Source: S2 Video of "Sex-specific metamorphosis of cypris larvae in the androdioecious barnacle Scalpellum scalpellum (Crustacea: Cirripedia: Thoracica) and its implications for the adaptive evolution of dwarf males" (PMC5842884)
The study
In this stalked barnacle, cypris larvae that settle on hydroids become large hermaphrodites, and those that settle in the receptacles of an adult hermaphrodite become dwarf males. The authors follow settled larvae of known age by light microscopy, confocal microscopy and video, and compare the two kinds of development.

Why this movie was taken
It covers the hermaphrodite side. Settled larvae were cut free through their cement and kept in glass vessels, to get a clearer view than on the original surface. They are unstained and untreated, filmed live under a dissection microscope on Super VHS tape in 1993 and later digitised; colours are natural and no marker is used. The movie opens with a title card whose drawing labels the cypris carapace, compound eye, tergum, scutum, carina, peduncle and cement (where the animal was cut free). Live footage is a single panel in a black border; more than one specimen can be in view. No clock or scale bar is seen in the frames supplied, and frame interval and exact ages are not stated. A free-swimming cyprid is about 0.75 mm long and 0.30 mm wide.

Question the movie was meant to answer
How do the shape, parts and outer covering of a settled larva on the hermaphrodite pathway change over time, if at all?

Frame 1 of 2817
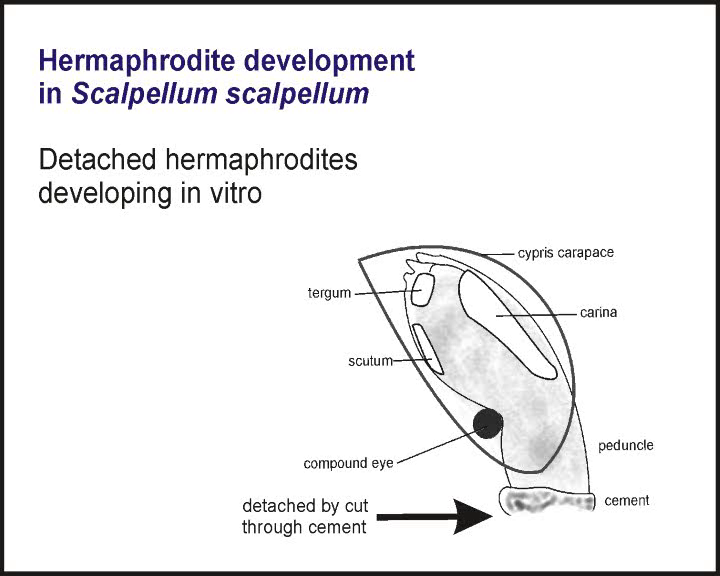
A settled *Scalpellum* cyprid is a larva that has stopped swimming and is rebuilding itself into a stalked barnacle. In barnacles generally, the cyprid attaches by its antennules, fixes itself with cement from glands, then replaces its swimming body under the old cuticle. The head end nearest the attachment becomes the peduncle, a flexible stalk, and the rest becomes the capitulum, which houses the feeding limbs behind protective plates. The larval compound eyes and bivalved carapace belong to the old body and are normally discarded.

No live animal is visible yet, so the opening drawing gives only the authors' map of an intermediate stage. It places a juvenile already carrying tergum, scutum and carina inside the cypris carapace, while its peduncle emerges beyond the carapace toward the cement. The compound eye lies outside the new body outline, next to the junction with the peduncle, which suggests larval tissue being left behind.

The cut through the cement frees the animal without removing the stalk, so growth can be followed in a vessel. The live footage can test whether the stalk lengthens, the plates separate and the carapace comes off, and whether this proceeds without attachment to a hydroid.

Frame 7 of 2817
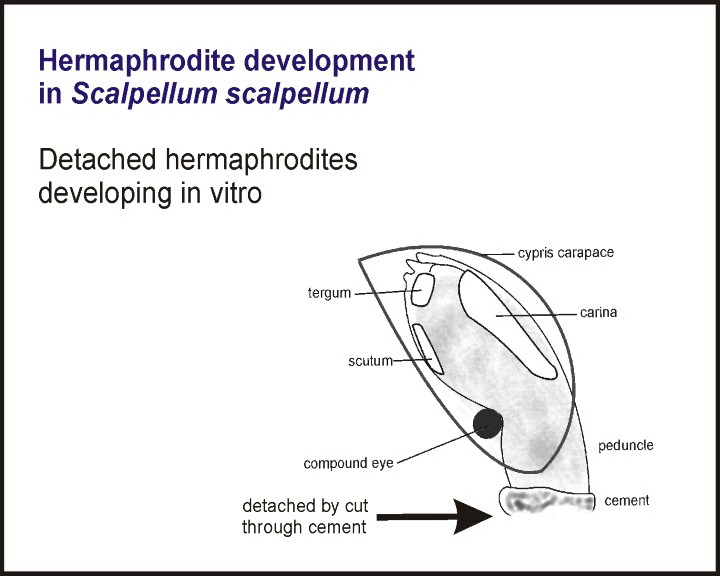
No living barnacle has appeared yet: the drawing is unchanged, so this interval says nothing about the pace of metamorphosis or whether detached animals survive and grow. The drawn juvenile is still a prediction to test. It has plates on its capitulum and a stalk already pushing out of the attached end, while the old carapace still encloses most of it. If live animals match it, the new body must be built beneath the larval cuticle before that cuticle is shed, with the peduncle emerging first.

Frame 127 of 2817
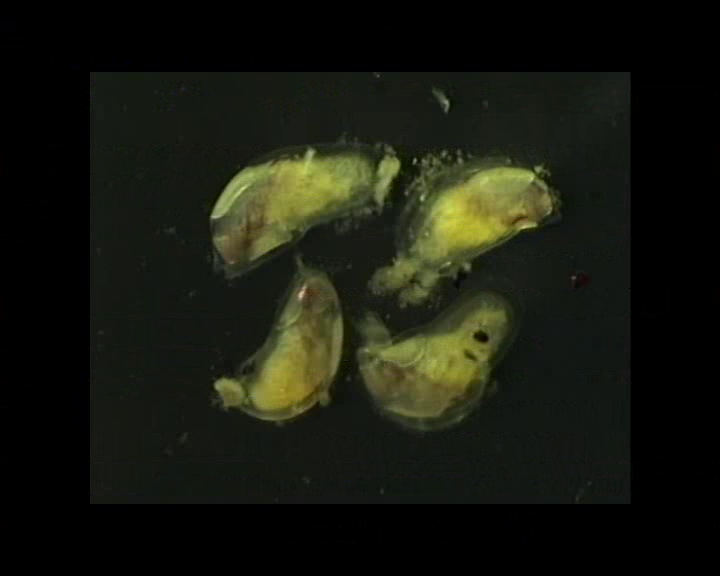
Four live juveniles now show the larval body already largely remodelled toward a barnacle plan, with a plated capitulum at one end and, at least in some, a short, thick peduncle continuing from it without a sharp break. In at least three, crumbly material, probably cement, marks the attached end. Dense yellow tissue fills the half nearest it, while the far half is browner and bounded by pale, curved plates. The yellow is probably lipid and yolk reserve carried over from the cyprid, which does not feed, and would fuel growth until the feeding limbs work.

One animal still carries two dark spots at its rounded end, best read as compound eyes or their remnants; none are obvious in the others, so the four may be at different stages or simply lie differently. A clear layer surrounds each body, but whether it is the old carapace or new cuticle is uncertain. This is the first live view, so it shows no growth yet.

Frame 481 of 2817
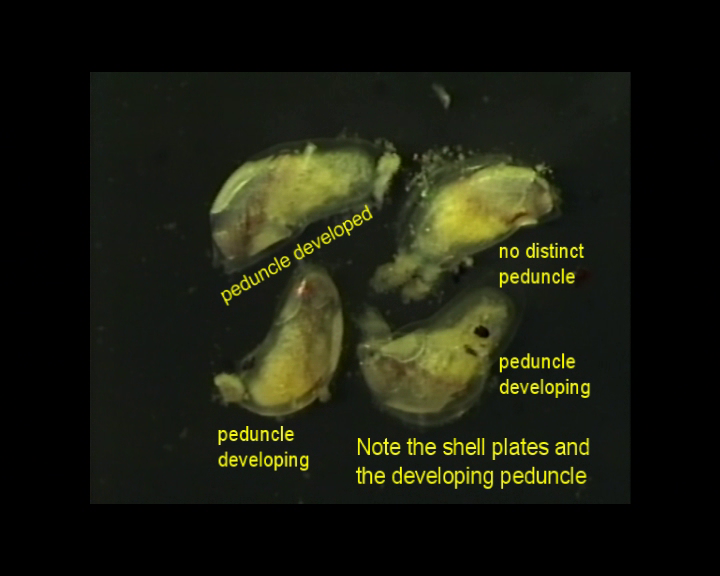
These hermaphrodites, captioned 3-6 days after settlement, are building the stalk out of the attached end of the body, but they have not all got equally far. None visibly grows here, so the evidence is the contrast between animals: the authors label one peduncle developed, two developing and one not distinct. Individual ages are not given, so reading them as a time series is an inference.

Pale plates already bound the far end of the animal without a distinct peduncle, suggesting that plate formation need not wait for the stalk. Its yellow mass is compact and intense, whereas in the animal with a developed peduncle it is paler and extends through the stalk. Reserves may be spreading or being used as the stalk grows, though lighting could contribute. The dark eye spots lie in the narrower end where that animal's peduncle is probably forming, roughly as the drawing placed them.

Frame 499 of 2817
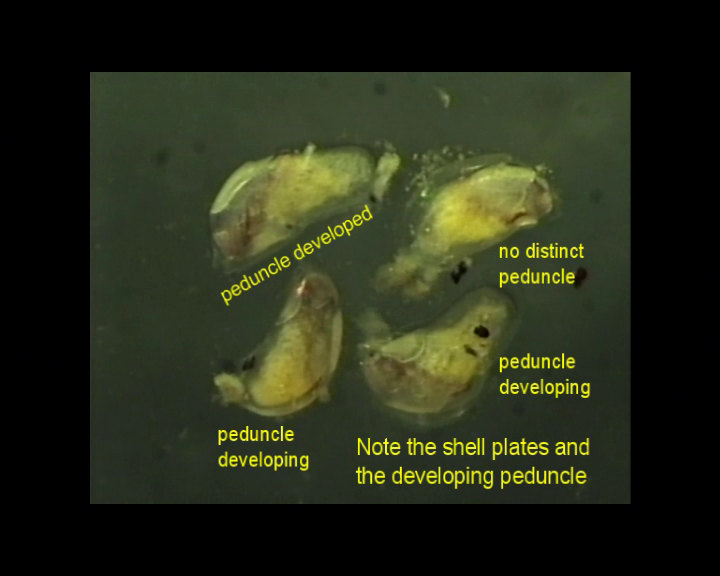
The juveniles did not visibly grow, moult or move over this interval; their outlines, plates and reserves are unchanged. The lighting brightened, revealing dark material that the black background had hidden.

This gives better evidence that the larval eyes are being left out of the new body. A dark clump lies just outside the animal without a distinct peduncle, near its cemented end, and another sits against the concave side of the developing animal opposite, also toward its attached end. Both positions fit the compound eye in the drawing, so they are probably eye remnants, and my earlier remark that no other animal showed obvious eyes partly reflected poor contrast. Debris remains possible, since a similar dark speck lies free of any animal.

A clear envelope with grains along its edge still stands off the animal without a distinct peduncle. It is probably the old cypris carapace, suggesting that plates and body are remodelled inside it before it is shed.

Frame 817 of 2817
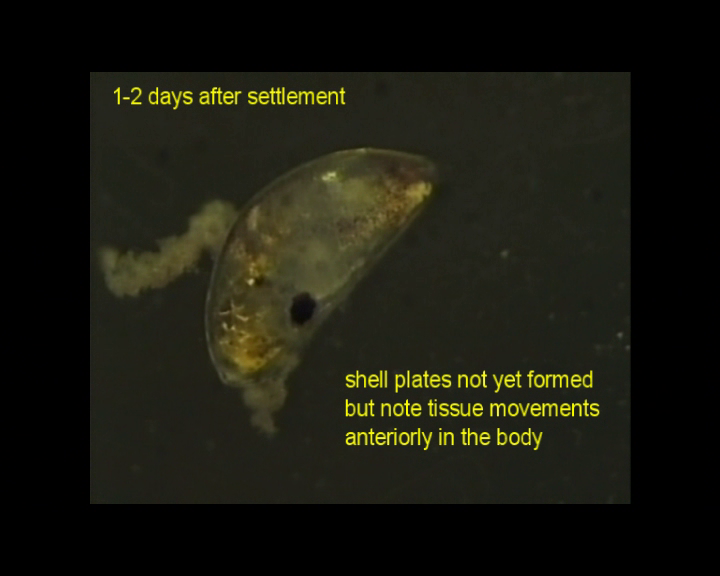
The movie steps back to a different, younger hermaphrodite, captioned 1-2 days after settlement, whose tissues are being rearranged while it is still cyprid-shaped. The smooth, intact carapace still encloses the body, and neither plates nor a peduncle is visible. Yellow reserves lie in separate patches in the anterior end, along the back and at the posterior tip, with paler, translucent tissue between them, unlike the dense masses seen at 3-6 days.

The anterior tissue contracts and mostly relaxes on camera. The compound eye, still inside near the ventral edge, is drawn toward the cement by about 2% of body length and then slides most of the way back, while the anterior yellow strands rearrange and the cement is tugged slightly. The carapace edge, the posterior tip and nearby debris hold still, so this is internal movement and not rocking of the animal.

The antennular muscles, which run to the attachment, are a likely cause. In Balanus amphitrite their contraction soon after cementation pulls the body toward the surface and presses the compound eyes against it, as the epidermis parts from the carapace (PMC3364257). The eye is therefore movable well before it leaves the body.

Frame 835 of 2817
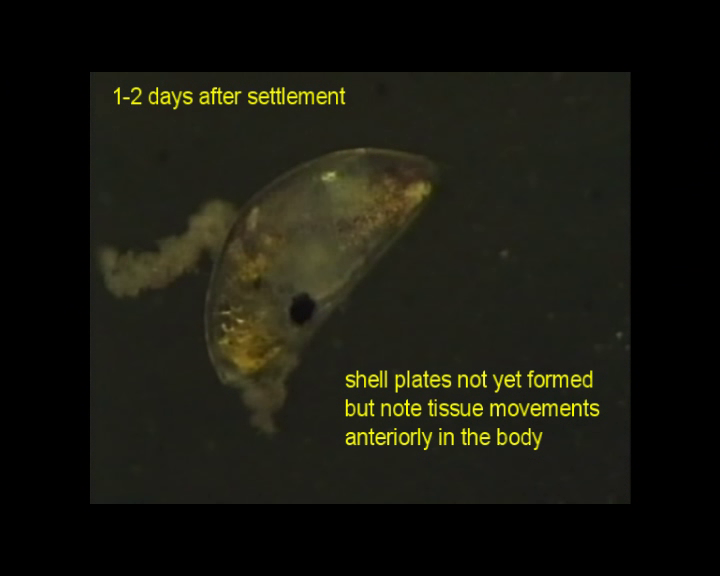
The cyprid keeps its larval form while soft tissue inside its anterior end probably makes small movements. The carapace outline, the compound eye and the cemented end hold their positions, but the fine pale strands among the anterior yellow reserves are arranged slightly differently, and a bright point just behind them, level with the eye, has gone. Because the body wall and eye did not shift with them, this looks like local movement inside a stationary shell rather than the whole animal rocking. The lamp dimmed and recovered in between, however, so some of the difference could be altered glare.

Muscle contraction is a likely cause, since tissue growth would not normally rearrange strands this quickly. In other barnacles, such movements help pull the body away from the old cuticle; no gap opening beneath the carapace can be made out here. There are still no plates or peduncle, so internal activity precedes visible remodelling of the outer form.

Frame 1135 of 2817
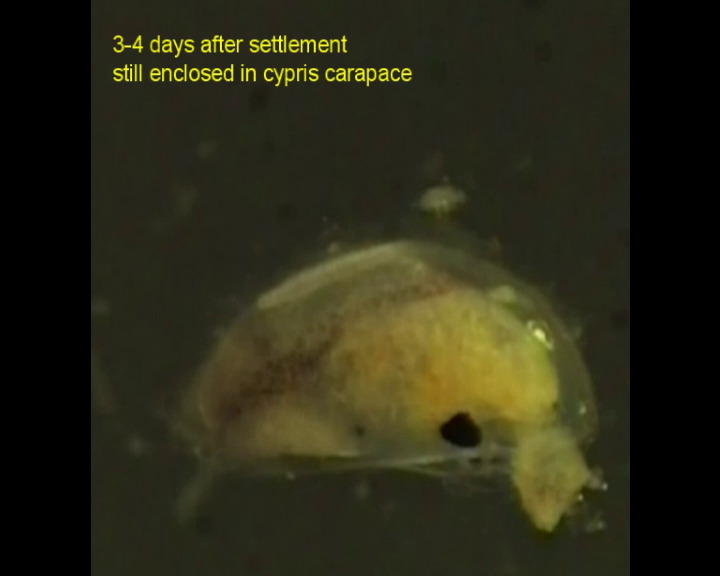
By 3-4 days, the hermaphrodite has drawn together into a compact juvenile inside the larval shell. This is apparently a different, more enlarged specimen, so the advance is a comparison between ages, not growth on camera. At 1-2 days tissue reached the carapace; now a clear space separates the rounded yellow mass from it at the anterior end and along part of the back. The epidermis has therefore probably detached from the old cuticle and is laying down a new one, while the carapace still serves as a protective case.

The scattered reserves seen earlier now form one dense anterior mass, where the peduncle should arise, though none yet emerges. The compound eye lies at the ventral margin of this mass, beside clear space, supporting its gradual exclusion from the new body. A pale strip along the back may be the first carina, but a carapace edge could look similar. Body and eye stay still during this shot, and the caption's "still enclosed" strengthens my earlier reading of the clear envelope as carapace.

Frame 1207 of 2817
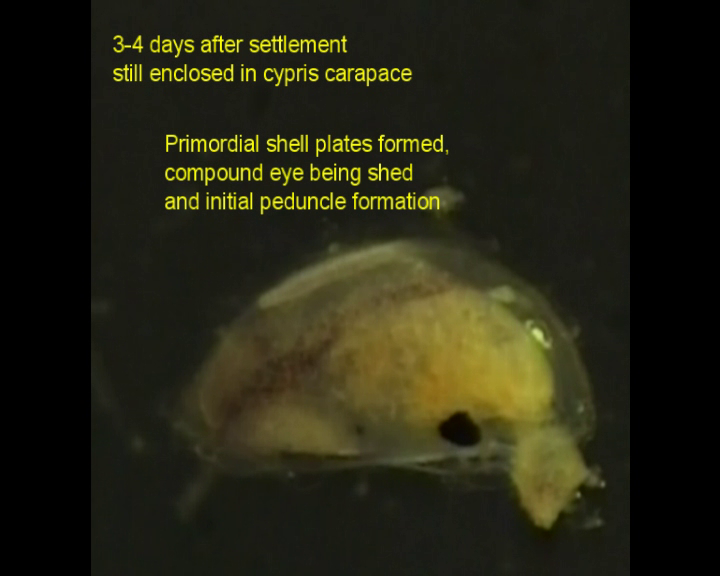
The juvenile barely moves in this interval: late on, the front of the yellow mass starts to draw back from the carapace, by less than 1% of body length, with no growth visible. Remodelling is too slow to show in a shot this short. What is new is the authors' reading, captioned as primordial plates formed, compound eye being shed and the peduncle beginning.

That makes the sharp-edged pale strip along the back more likely to be the carina, lying where the opening drawing puts it; the scuta and terga cannot be picked out with confidence. In related barnacles, primordial plates begin as thickened, uncalcified cuticle, which would let the epidermis lay them down while the carapace still protects it.

My earlier note treated the peduncle as not yet begun; the rounded, reserve-filled anterior mass is probably its first stage, not yet extended beyond the carapace. The eye keeps its place at the ventral margin, so "being shed" probably means exclusion from the new tissue, with expulsion still to come. Plates and stalk therefore seem to start together, before the larval shell is lost.

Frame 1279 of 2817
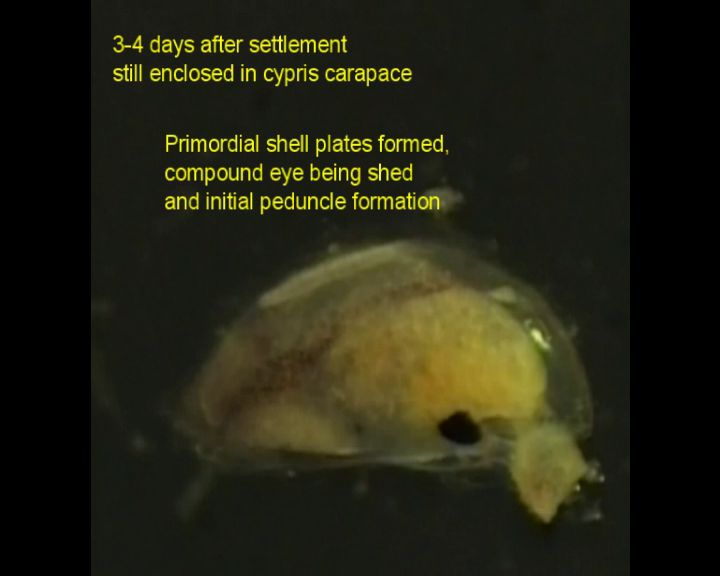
The juvenile inside the carapace makes a slow, slight contraction at its attached end. The front of the yellow mass draws back by nearly 2% of body length, widening the space beneath the carapace, while its lower edge lifts between the compound eye and the cement. The cement is hauled up toward the body by about the same amount, whereas the carapace and the eye barely move, so this is not a tilt of the whole animal.

Growth would not normally make tissue withdraw within one short shot, so muscle contraction or a shift of body fluid is the likely cause. That the cut-free cement follows the tissue suggests the two are joined, probably through the antennules. On a real surface the same pull would move the body instead. Such movements would probably help free the new body from the old cuticle and work the peduncle rudiment toward emergence. The eye is not carried along with the tissue edge, which fits its being loosely connected and on the way out, but it is not expelled here. The carapace stays intact, and no plate changes visibly.

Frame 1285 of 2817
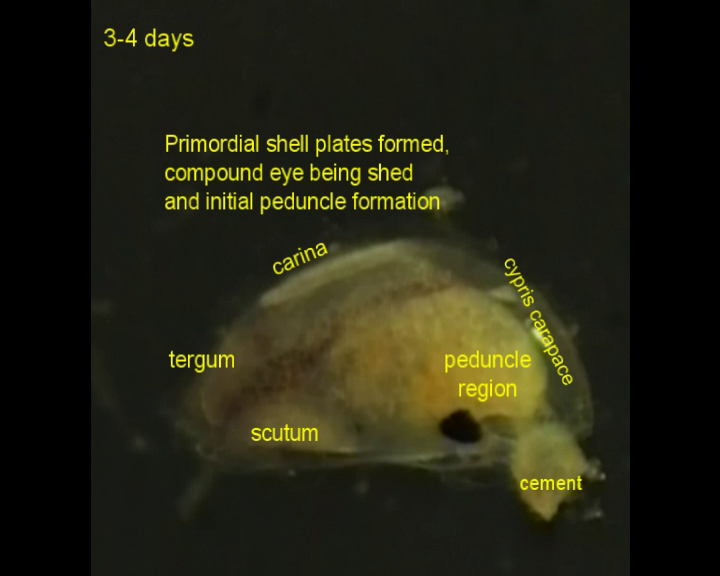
The juvenile did not visibly grow, moult or move over this brief interval, and the slight withdrawal at its attached end neither advanced nor reversed. What is new is the authors' labelling, which shows that the adult body plan is already laid out inside the larval shell.

The pale strip along the back is confirmed as the carina. The scutum and tergum, which I could not pick out earlier, are placed over the pale ventral lobe and at the posterior end. These plates mark the future capitulum, while the reserve-filled mass beside the cement is labelled peduncle region, supporting my reading of it as the stalk rudiment.

Capitulum and stalk therefore seem to be set apart before the stalk extends. Storing reserves at the stalk end would probably put fuel close to where growth is needed next, though that is a guess. The eye still sits at that region's ventral edge, not yet expelled.

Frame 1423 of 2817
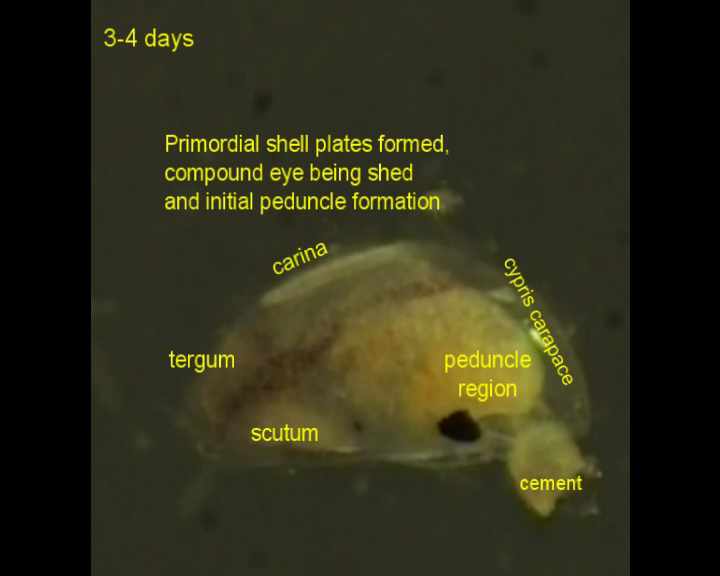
The juvenile finishes its contraction inside the carapace and holds it, with no growth, eye expulsion or stalk extension. Early in the interval the front of the peduncle rudiment and the cement rise together a little further, by about 1% of body length; after that the gap at the attached end is neither widened nor reversed. That suggests sustained muscle tone or a lasting shift of body fluid rather than a brief twitch.

The peduncle rudiment still appears tied to the cement by a narrow pale bridge across the clear space, and their joint movement supports that link. This is probably tissue around the larval antennules, which in barnacles run into the cement, so the new body could withdraw from the carapace while keeping its anchor.

A brownish band, more distinct under the brighter lighting, separates the reserve-filled peduncle region from the plated capitulum. It may be tissue of the developing body or pigment, but its identity cannot be settled here.

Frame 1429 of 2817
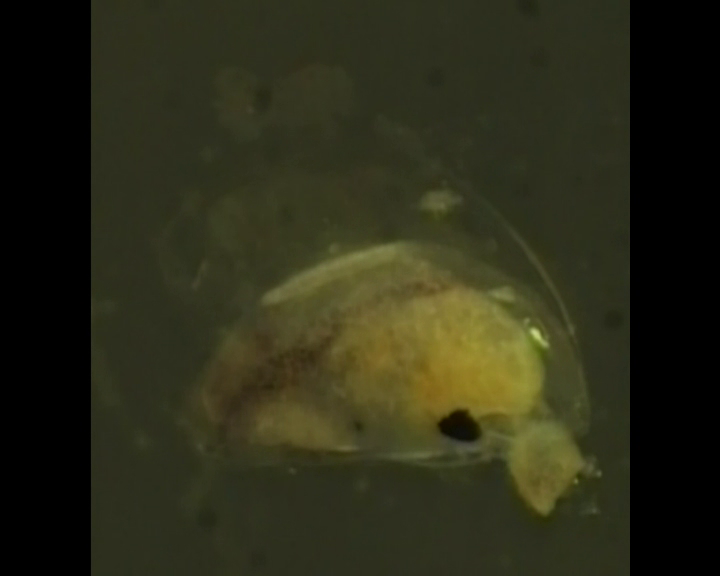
The juvenile did not change over this interval: its carina, contracted peduncle rudiment, compound eye and cement all keep their places. The faint curved line and pale outlines that appear outside its back are the next shot fading in, so they are not a carapace lifting off or a second cuticle being shed.

With the labels gone, the carina is the only plate with a crisp edge. The scutum region is a pale, rounded lobe and the tergum region has no clear boundary, which could mean the plates differ in thickness or only in how they face the camera.

A small dark speck sits between the scutum region and the compound eye, on the capitulum side. It may be the nauplius eye, which in other barnacles is kept through metamorphosis while the compound eyes are lost, but a stray pigment fragment is equally possible. The compound eye itself is still not expelled.

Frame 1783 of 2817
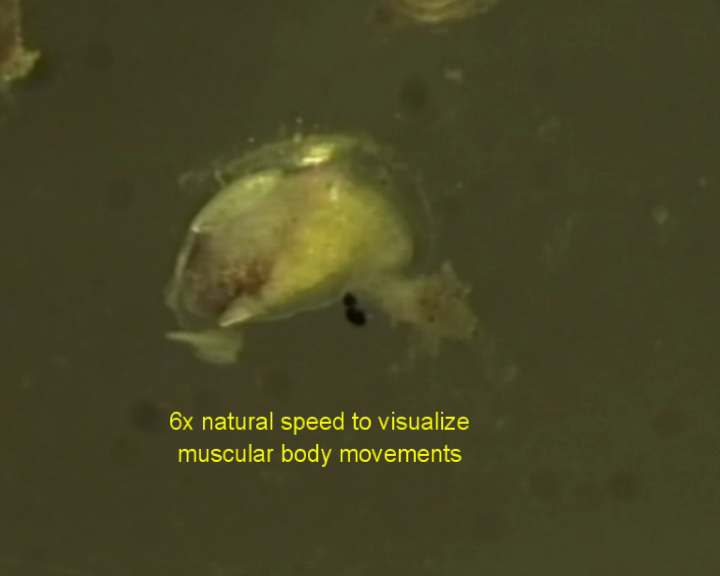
The hermaphrodite gets rid of its compound eyes while the body is still in the larval shell, then works the new body with slow muscular movements. In one specimen, captioned as having completely shed its eyes, two dark clumps hang outside the body near its reserve-filled end, tangled in clear strands, while a clear carapace still surrounds the tissue. In Balanus amphitrite too the eyes are expelled before the carapace goes, together with the antennular cuticles and still loosely attached (PMC3364257).

A different animal follows, played at 6x speed. Once the steady fall in magnification is allowed for, its capitulum nods toward the belly by about 7% of body length and then swings back, while its outline turns from angular to rounder. The top of the reserve mass sinks about a tenth of the body's depth and slides toward the attached end. The clear layer over the back, the cement and the two expelled eyes hardly move, so the body is flexing inside a separate, stationary casing, probably the carapace. Muscles working against body fluid would explain this, and the sliding may help loosen the shell. The peduncle region neither lengthens nor withdraws measurably.

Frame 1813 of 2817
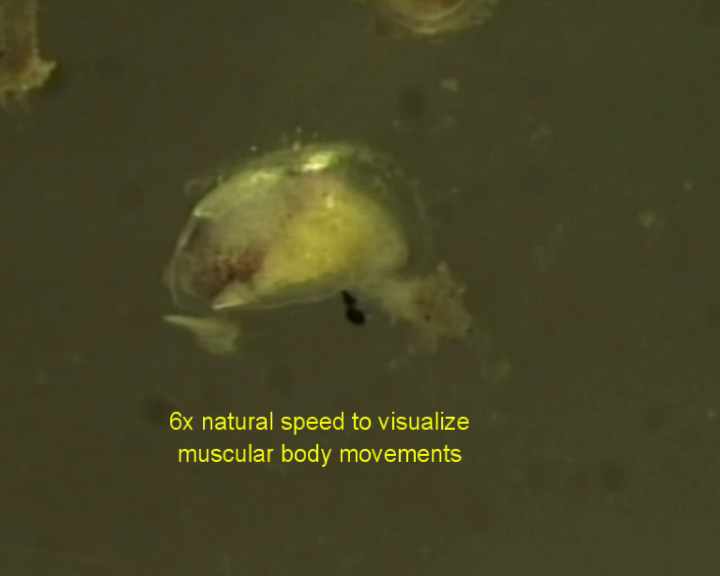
The juvenile now flexes the other way inside its clear shell: the free end of the capitulum swings toward the back by nearly a tenth of body length, pivoting near the narrow tissue bridge to the cement, and passes its starting position. The back of the reserve mass, earlier drawn toward the attached end, slides toward the free end again. The animal does not become lower from back to belly; once the falling magnification is allowed for, it gets very slightly longer and its capitulum slightly deeper.

Extension after contraction suggests that one set of muscles relaxes while others, or body fluid pressure, stretch the body out. The yellow reserves remain together and deform with it. The clear layer over the back stays put while the tissue beneath it slides, so this slow bending could loosen the old cuticle and later help push out the stalk, though neither happens here.

The pale fragment below the capitulum rises with it, so it is probably attached, perhaps loose cuticle. The expelled eyes stay beside the cement bridge as the free end moves, so they probably hang from the attached end and no longer follow the capitulum.

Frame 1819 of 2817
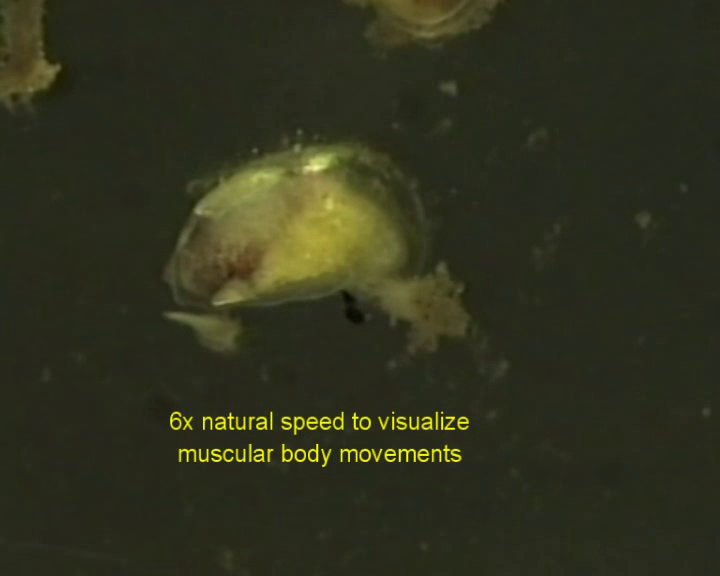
The juvenile's swing toward the back slows but does not quite stop. The free end of the capitulum and the pale fragment beneath it still rise, at roughly a third of their earlier speed, while the cement, the expelled eyes and the clear layer over the back stay put apart from the falling magnification. The movement therefore tails off smoothly, which fits slow muscle activity or fluid pressure rather than rapid twitching.

Against the darker background, the clear envelope is easier to follow around the attached end. It arches from the back past the reserve-filled peduncle rudiment toward the cement and stays clear of the tissue, so it is probably the old carapace, already separated from the new body there. The rudiment has not pushed beyond it, and the expelled eyes still hang beside the tissue bridge. Flexing up to now has therefore neither extended the stalk nor cast off the shell.

